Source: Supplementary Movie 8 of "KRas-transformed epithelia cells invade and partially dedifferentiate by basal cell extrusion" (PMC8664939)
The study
The authors use the transparent epidermis of living, anaesthetised zebrafish embryos as a model for simple epithelia. They express the oncogene KRasV12 in scattered cells of the outer epidermal layer (periderm), using the krt4 promoter, and film what becomes of those cells.

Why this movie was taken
To follow an individual KRasV12 cell over many hours in an embryo also injected with a morpholino against p53, a pro-apoptotic gene. Magenta is Lifeact-mCherry, which labels actin in the periderm; green is EGFP from the EGFP-T2A-KRasV12 construct, in which EGFP is not tethered to KRas, so green marks cells expressing the construct. Single panel, confocal time-lapse. The yellow dotted line in the frames is the authors' tracking mark for one cell. The paper gives 24-48 hours post-fertilisation for these movies and, in its general methods, 3-7 min between frames; the exact interval and scale for this file are not given, and no clock is visible in the frames supplied.

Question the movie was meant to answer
What happens over time to a KRasV12-expressing cell that starts in the outer epidermis?

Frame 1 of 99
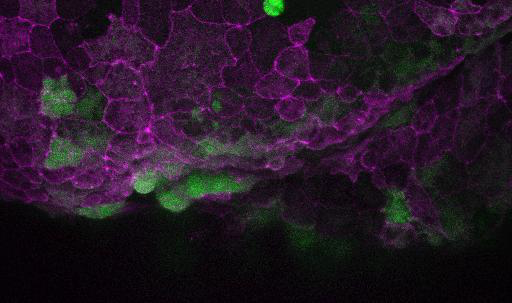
The embryo's skin at this stage is a bilayer: flat, polygonal periderm cells sealed together by junctions cover a basal layer of keratinocytes that rests on the basement membrane. A healthy periderm keeps its barrier intact while individual cells divide, die or leave. Here scattered cells carry KRasV12, which drives growth signalling and, in other epithelia, can alter a cell's cortex and adhesion so that it is pushed out apically or slips basally. The p53 morpholino should blunt p53-dependent apoptosis, so the movie can test whether a mutant cell still leaves the outer layer, and in which direction, when that death route is weakened.

At the start the periderm is largely continuous, with Lifeact marking cortical actin along the shared borders of cells that vary widely in size. Several EGFP-expressing cells still lie among these neighbours; one has a lobed, scalloped margin, perhaps an early change in its cortex or contacts. Others are rounded and bulge at the embryo's edge, and one bright, compact sphere may already be extruding or dead, though a single frame cannot show which. Fainter, blurred EGFP could mean weaker expression or cells lying deeper. No cell's fate is settled yet.

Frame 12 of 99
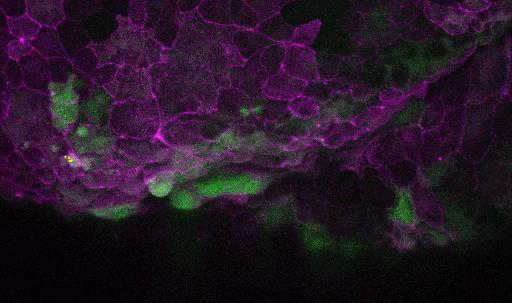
The tracked KRasV12 cell gives up its place in the periderm by contracting and then breaking apart. It is still broad and flat at frame 3, but within one frame its EGFP area falls by about a third while its peak Lifeact nearly doubles. Such fast shrinkage with cortical actin enrichment suggests actomyosin contraction, by the cell itself, its neighbours or both. Small bodies carrying EGFP and Lifeact then scatter around the core, which holds about a third of the original area from frame 7 and still carries EGFP at frame 12. This resembles apoptotic fragmentation during extrusion, but a living cell shedding membrane and cytoplasm as it leaves could look the same; another KRasV12 cell from this study scatters EGFP bodies similarly within minutes. No death marker separates the two, so p53 dependence cannot be judged. Neighbouring periderm shows no lasting gap, so the barrier probably resealed; whether the pieces left apically or were taken up below is unclear.

The loss is selective: the lobed EGFP cell nearby persists, though narrower and crossed for a time by an actin line, perhaps a new border or a fold. Small EGFP bodies elsewhere keep shifting, possibly debris inside phagocytes or small cells that left earlier.

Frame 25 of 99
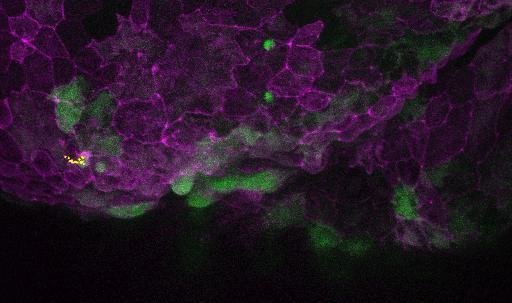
The tracked KRasV12 cell does not recover a place in the sheet. What remains is one compact, rounded core that still carries both EGFP and bright Lifeact, with a separate EGFP-bearing round body beside it. So the core is recognisably material of the expressing cell, whether a small living cell or a corpse. At least one other fragment, below the lobed cell, has faded from view, perhaps cleared, shed or out of focus. The track creeps only slowly and mostly with the drifting skin, so nothing yet shows that the core is migrating. The surrounding periderm still shows no open gap.

The small EGFP bodies in mid-field behave differently: they pair, merge in projection, then separate, one travelling about a cell's width while the periderm borders around it hold their pattern. Such independent movement means either that motile phagocytes carry EGFP debris or that the bodies are themselves small KRasV12 cells that left the sheet earlier; no leukocyte or nuclear marker decides.

The lobed EGFP cell and the bright sphere at the embryo's edge both persist, so rounding alone has not meant rapid loss. The line across the lobed cell is still present, making a border between two cells more plausible, though a fold remains possible.

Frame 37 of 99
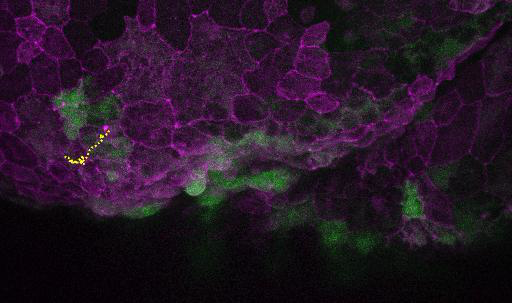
The remnant of the tracked KRasV12 cell sets off through the tissue and loses its EGFP on the way. It travels between frames 29 and 33, roughly a cell's width toward the lobed cell, then slows; skin drift is less than a tenth of the move, and the round EGFP body once beside it only shifts with the skin. At the start of the run the moving body still carries clear EGFP with Lifeact, which ties it to the expressing cell. EGFP then disappears within about two frames (32-34), while a compact Lifeact-rich spot goes on. The round EGFP body nearby keeps its signal over those frames, so photobleaching cannot explain the loss.

A small surviving cell may be crawling beneath the periderm after leaving basally, having ruptured or shed its EGFP-bearing cytoplasm. Equally, a phagocyte may be carrying a corpse: acid quenches EGFP but spares mCherry, so an acidifying phagosome could give the same switch. The depth is unresolved, and the Lifeact spot could also have parted from an EGFP body that left focus.

The two mid-field EGFP bodies also part: one crosses several borders and disappears, while the other dims within a few frames, through digestion or loss of focus. The lobed cell persists, but its dividing line is harder to see, weakening the border interpretation.

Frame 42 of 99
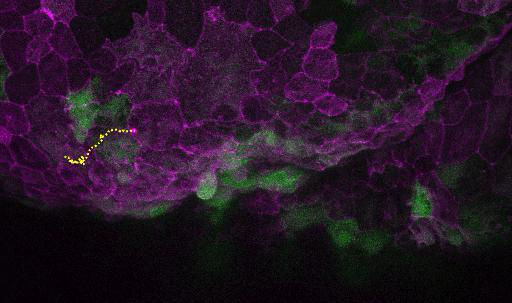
The remnant of the tracked KRasV12 cell has stopped its fast run and stalled at the edge of a large polygonal periderm cell. It covers the last short gap by about frame 39. After that the spot and the border shift together with the whole skin, so most of the later track is tissue drift, not migration. It remains compact and rich in Lifeact with no clear EGFP, and it shows no resolvable protrusions. A crawling cell pausing against a neighbour and a phagocyte holding a corpse both still fit. The bright actin could also be partly the junction it overlaps. The polygonal cell keeps its shape, so nothing suggests that the remnant is wedging back into the sheet.

The EGFP-bright sphere at the embryo's edge becomes pear-shaped in the last two frames, perhaps strained by the moving skin or still attached on one side. Lifeact also brightens at a few distant cell corners, probably local contraction, but the sheet stays closed.

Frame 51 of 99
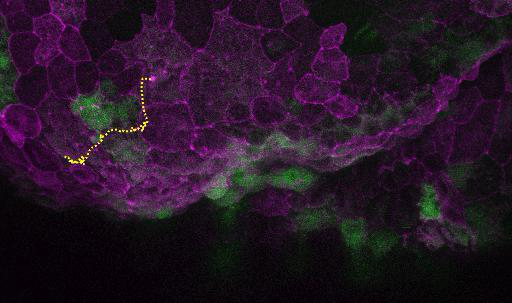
The tracked remnant resumes travelling, so its stall was a pause. Until about frame 47 it makes only short moves just inside the margin of the polygonal periderm cell, roughly half of them skin drift. It then covers most of a cell's width by frame 49, passes between that cell and the EGFP-bearing cells beside it, and turns sharply over the large, scalloped neighbour by frame 51. This run cuts across the skin's drift and is about ten times larger, and the borders it passes stay intact, so the remnant is probably moving above or below the sheet rather than through its junctions.

A faint, hazy body accompanies the Lifeact-rich spot in several frames, perhaps the rest of a small cell or a phagocyte around its cargo. Stop-and-go motion with sharp turns suits an actively crawling cell, but not whether that is the KRasV12 cell itself or a macrophage carrying its corpse.

The lobed cell retracts its lower extension and becomes more compact, but stays in place. The EGFP-bright sphere looks broader and dimmer, through flattening or lost focus.

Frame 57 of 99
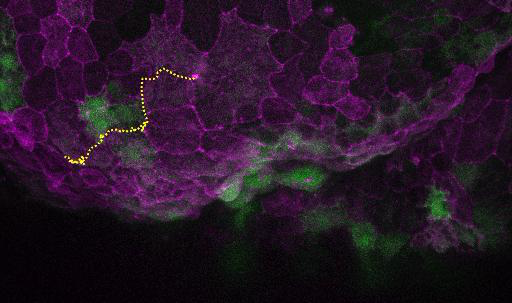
The tracked remnant keeps migrating, first slowly and then in a burst. Until about frame 54 it works its way along the scalloped periderm cell at about half its later pace, with skin drift giving only a small part of the movement. Between frames 54 and 56 it turns, crosses the lower part of that cell, and then slows at its border with the very large neighbour. Its path now runs with the drift, but it moves several times faster than the cells around it.

Those borders neither part nor bend as it passes, which supports travel above or below the sheet. Stopping beside a border once more could mean that junctions, or the surface near them, offer better grip, although two such pauses may be chance. The spot stays rich in Lifeact with a faint halo and no clear EGFP. Because EGFP is untethered, a ruptured cell could have lost it, so this still does not separate a surviving KRasV12 cell from a phagocyte carrying its corpse.

The lobed EGFP cell persists in place, so fates continue to differ between expressing cells.

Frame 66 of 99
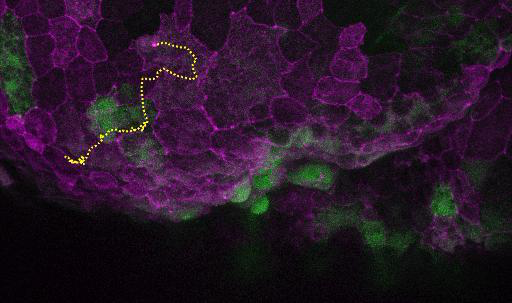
The tracked remnant doubles back, the clearest sign yet that it moves actively. Until about frame 61 it advances along the border between the scalloped periderm cell and its very large neighbour at a moderate pace. It then leaves that border and crosses the scalloped cell to its far side by frame 66, against the skin's drift and about ten times faster than it. The borders it passes stay closed, so neither tissue flow nor wedging through junctions explains the path.

A pale, rounded Lifeact-bearing body lies next to the bright spot, mostly on its leading side, and stands out clearly from about frame 64. The spot may therefore be only the actin-dense part, perhaps the rear, of a larger cell. This leans toward a small surviving periderm-derived cell, but a phagocyte carrying Lifeact-labelled debris would look similar, and the overlapping scalloped cell could contribute signal.

The lobed EGFP cell stays in place. At the embryo's edge a rounded EGFP body emerges where haze lay before: between frames 64 and 66 its sharp area more than doubles and its centre shifts outward. It may be starting to extrude apically, although movement into focus is not excluded.

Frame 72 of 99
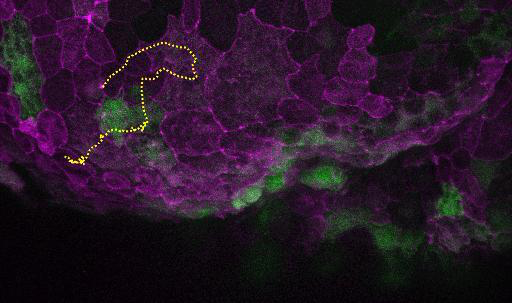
The tracked cell or remnant now makes a sustained run, curving back toward the lobed EGFP cell against the skin's drift and speeding up after frame 70. The pale, rounded Lifeact body travels with the bright spot, mostly ahead of it, past several intact periderm borders. It therefore belongs to the moving object, not the scalloped cell, so the spot is probably an actin-dense rear or internal cargo of one small migrating cell. EGFP is still not evident, so a surviving KRasV12 cell and a phagocyte carrying Lifeact debris remain possible.

At the embryo's edge, the rounded EGFP body grows in outline, moves further outward and stands clear of the tissue by frame 69, then is gone by frame 70. Its EGFP does not thin as its outline grows to about one and a half times the area, so simple swelling fits poorly; apical extrusion and shedding fit best, with a focus change contributing. In zebrafish larval skin, Ras-mutant cells are known to protrude apically and be lost (PMC8933407). Its EGFP-expressing neighbours stay. Actin also brightens at one distant periderm junction in the last two frames, perhaps local contraction.

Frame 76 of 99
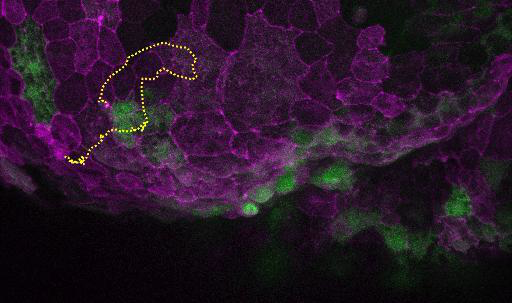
The tracked cell or remnant ends its run beside the lobed EGFP cell, its fast phase over. It advances along that cell's flank until frame 74. The hook in its path after that is mostly the skin sliding and carrying both together, not a new steered turn. The pale Lifeact body that travelled with it is faint by frame 74 and hard to find afterwards. A small migrating cell may have rounded up or moved out of focus, so I cannot tell whether the remaining spot is its actin-dense part or cargo. Pausing against a KRasV12 neighbour could be attraction or chance; the lobed cell shows no clear reaction.

At the embryo's edge, another EGFP-expressing cell rounds into a compact, brighter sphere between frames 73 and 76 and protrudes further outward beside its rounded neighbour. This looks like early apical extrusion, though a focus change could contribute, and it has not detached.

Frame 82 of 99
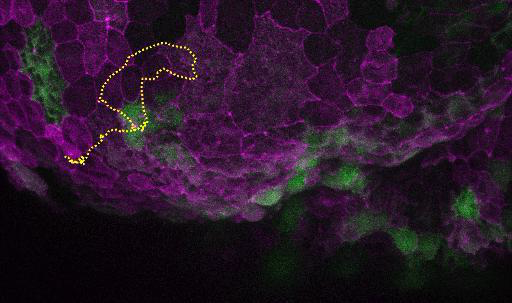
The tracked cell or remnant leaves its resting place on the lobed EGFP cell's flank and crosses into that cell's territory. At first it edges along the upper margin, much of it with skin drift. From about frame 79 it moves inward and lies well inside the EGFP area by frame 82, outpacing the lobed cell itself. That cell keeps its outline and EGFP, so the spot is probably sliding over or under it, although engulfment by the lobed cell is not excluded. EGFP around the spot now belongs to the host and says nothing about the spot's identity. My pause at frame 76 was therefore only another stop.

At the embryo's edge, the compact sphere loses EGFP over frames 77-81, leaving a rounded Lifeact body near the same place while its neighbour stays bright. Because EGFP is untethered, membrane rupture in a dying cell could release it. Shedding or a focus shift that reveals another cell would look similar, so extrusion remains unproven.

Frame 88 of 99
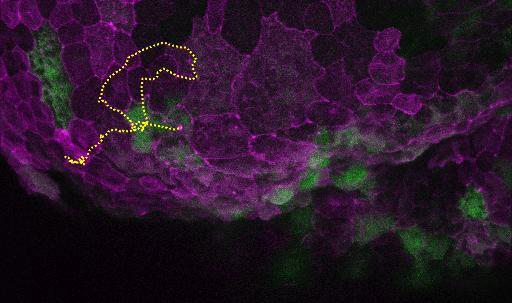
The tracked cell or remnant comes out the far side of the EGFP-expressing cell it was crossing, so that cell was a surface to travel over or under, not a destination. It lingers inside the EGFP area through frame 83, reaches the margin at frame 84, and then moves in a nearly straight line at a steady pace. It stops short of, or just reaches, a polygonal periderm cell by frame 88. The run is with the skin's drift but several times faster. The EGFP cell keeps its general outline and stays behind, which argues strongly against the engulfment I left open.

Lifeact remains concentrated in one compact spot, and no distinct EGFP body leaves with it, although faint EGFP from underlying cells blurs this test. A motile surviving cell and a phagocyte carrying labelled debris therefore both still fit.

At the embryo's edge, the rounded Lifeact body persists beside its EGFP-bright neighbour, so it has not been shed.

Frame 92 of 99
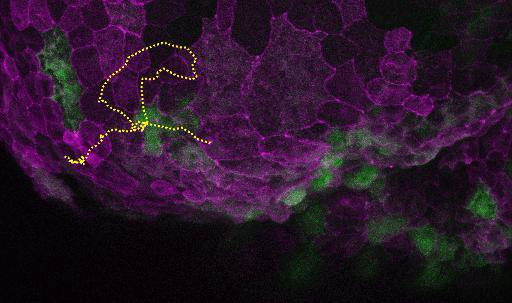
The tracked cell or remnant keeps going, so reaching the polygonal periderm cell was not an end point. It meets that cell's margin by about frame 89, loses speed through frames 90-91, then picks up again by frame 92, turning obliquely to follow the margin toward the embryo's edge. Skin drift accounts for roughly a third of the displacement. This is another slowing at a border, which modestly supports the idea that junctional ridges guide or grip it, although chance overlap remains possible. The polygonal cell's outline neither opens nor deforms, and no EGFP body accompanies the small Lifeact spot, which is hard to separate from cortical actin by frame 92. Survivor or phagocyte cargo is therefore still undecided.

The EGFP cell that was crossed stays in the sheet. At the tip of another, elongated EGFP cell, a small Lifeact-rich neighbour draws in to a compact body and its actin peaks near frame 90, then it broadens and dims again by frame 92. This reversible pulse fits a passing actomyosin contraction rather than a committed exit. A second compact Lifeact-rich area nearby was already bright earlier and comes back into clear view here; neither has left the sheet.

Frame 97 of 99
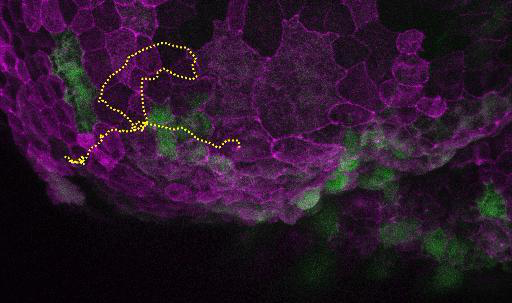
The tracked cell or remnant stops following the polygonal periderm cell's margin and passes into that cell's territory, changing pace and direction as it goes. It advances to frame 93, stalls at frame 94, turns away from the embryo's edge and runs fast through frame 96, then swings back toward the edge by frame 97. Skin drift explains perhaps 40% of the net displacement but not these reversals, so it is probably still crawling or being carried by a motile cell. The polygonal cell shows no opening as it passes, consistent again with travel over or under the sheet. Its small Lifeact spot still carries no distinct EGFP, so its identity remains open.

Beside the lobed EGFP cell, a dim, elongated EGFP-bearing body becomes two rounded bodies from frame 95, with a Lifeact-rich seam rising between them. This could be one cell dividing, with actin gathering at the cleavage plane, or two overlapping cells rounding against each other before extrusion. Borders elsewhere do not change in sharpness at that moment, so a general focus shift is unlikely, though a local one remains possible. The two Lifeact-rich compact cells near the elongated EGFP cell remain in place, so their actin enrichment has not led to loss.

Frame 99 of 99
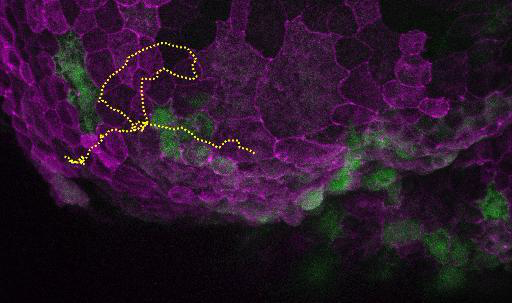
The tracked cell or remnant is still travelling when the movie ends. It drops its reversals and advances at an even pace across the polygonal periderm cell's territory, obliquely toward the embryo's edge. Skin drift runs broadly the same way but explains only about a quarter of the displacement, and the sheet shows no opening. Within this movie, then, a KRasV12 cell contracts and fragments out of the periderm, and a body that at first carries both EGFP and Lifeact, then Lifeact alone, roams for most of the recording without visibly rejoining the sheet. A viable cell migrating beneath the periderm after basal exit would explain this, but so would a phagocyte carrying its debris. Without depth, a leukocyte marker or lasting EGFP, I cannot decide between them or credit the p53 morpholino.

Beside the lobed EGFP cell, the two rounded EGFP bodies persist and the Lifeact seam between them strengthens further. Whole rounded cells, perhaps daughters of a division, now fit better than fragmentation, but no nuclear marker shows mitosis. The lobed and elongated EGFP cells remain, so KRasV12 expression has not produced one uniform fate.

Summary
The periderm is a sheet of flat cells sealed by actin-lined junctions, and it can lose individual cells without opening. Here one EGFP-positive KRasV12 cell contracts within about a frame, becomes ringed by Lifeact and scatters small bodies by frame 12, leaving no lasting gap. A compact core carrying both EGFP and Lifeact lingers, then runs between frames 29 and 33; EGFP vanishes over frames 32-34 while a Lifeact-rich spot goes on. The spot stalls beside a periderm border until about frame 47, then moves in bursts, often with a pale Lifeact body on its leading side, doubling back at frames 61-66. It crosses the territory of a lobed EGFP cell at frames 79-84 and is still travelling at frame 99. Skin drift explains only part of this path, and the borders it passes stay closed, so it probably travels over or under the sheet.

Other expressing cells differ. The lobed cell stays in place throughout, while some cells at the embryo's edge round up or disappear from view, one after moving clear of the tissue at frames 65-69. At the paper's general 3-7 min per frame, the movie would span roughly 5-11 hours.

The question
The movie answers it partly. The tracked KRasV12 cell leaves the outer layer by contracting and fragmenting (frames 1-12), and a remainder then moves long distances without visibly rejoining the sheet (frames 29-99). The reversal at frames 61-66 and the passage across the lobed cell at frames 79-88 best show active movement. EGFP in the core when it sets off links the moving body to the KRasV12 cell or its corpse.

Basal exit followed by migration of a surviving cell fits. A phagocyte carrying a labelled corpse also fits, because EGFP is lost early in the run and neither depth nor a leukocyte marker is shown. The fragmentation resembles apoptosis but could also be shedding by a living cell. Without a matched control or death marker, p53's role cannot be judged. The persistent lobed cell shows that this fate is not universal.

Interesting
1. The moving body loses EGFP within about two frames (32-34) but keeps Lifeact-mCherry, while an EGFP body nearby stays bright. Bleaching cannot explain that. Rupture or shedding of cytoplasm could, and so could an acidifying phagosome, since acid quenches EGFP but spares mCherry. I am confident of the loss, less sure that one object is followed through it, and cannot name its cause. An acid-resistant tag, a nuclear marker, a macrophage reporter and z-stacks would distinguish these.

2. The remainder moves in bursts and slows near periderm borders (around frames 42, 57 and 90). Junctional ridges may guide or grip it. I am fairly sure of the bursts but much less of the link to borders. Drift-corrected tracks could be tested against randomised border positions, then repeated after junctions are perturbed.

3. Expressing cells differ in fate: the tracked cell breaks up early, the lobed cell persists, and late on a dim EGFP-bearing body beside it becomes two rounded bodies with a strengthening Lifeact seam (frames 95-99), which may be a division or two cells rounding together. KRas dose, local crowding or cell-cycle stage could set this. The differences are clear; the division is a guess. Measuring EGFP, ERK activity and local density, with a nuclear marker and EGFP-only controls, would test it.

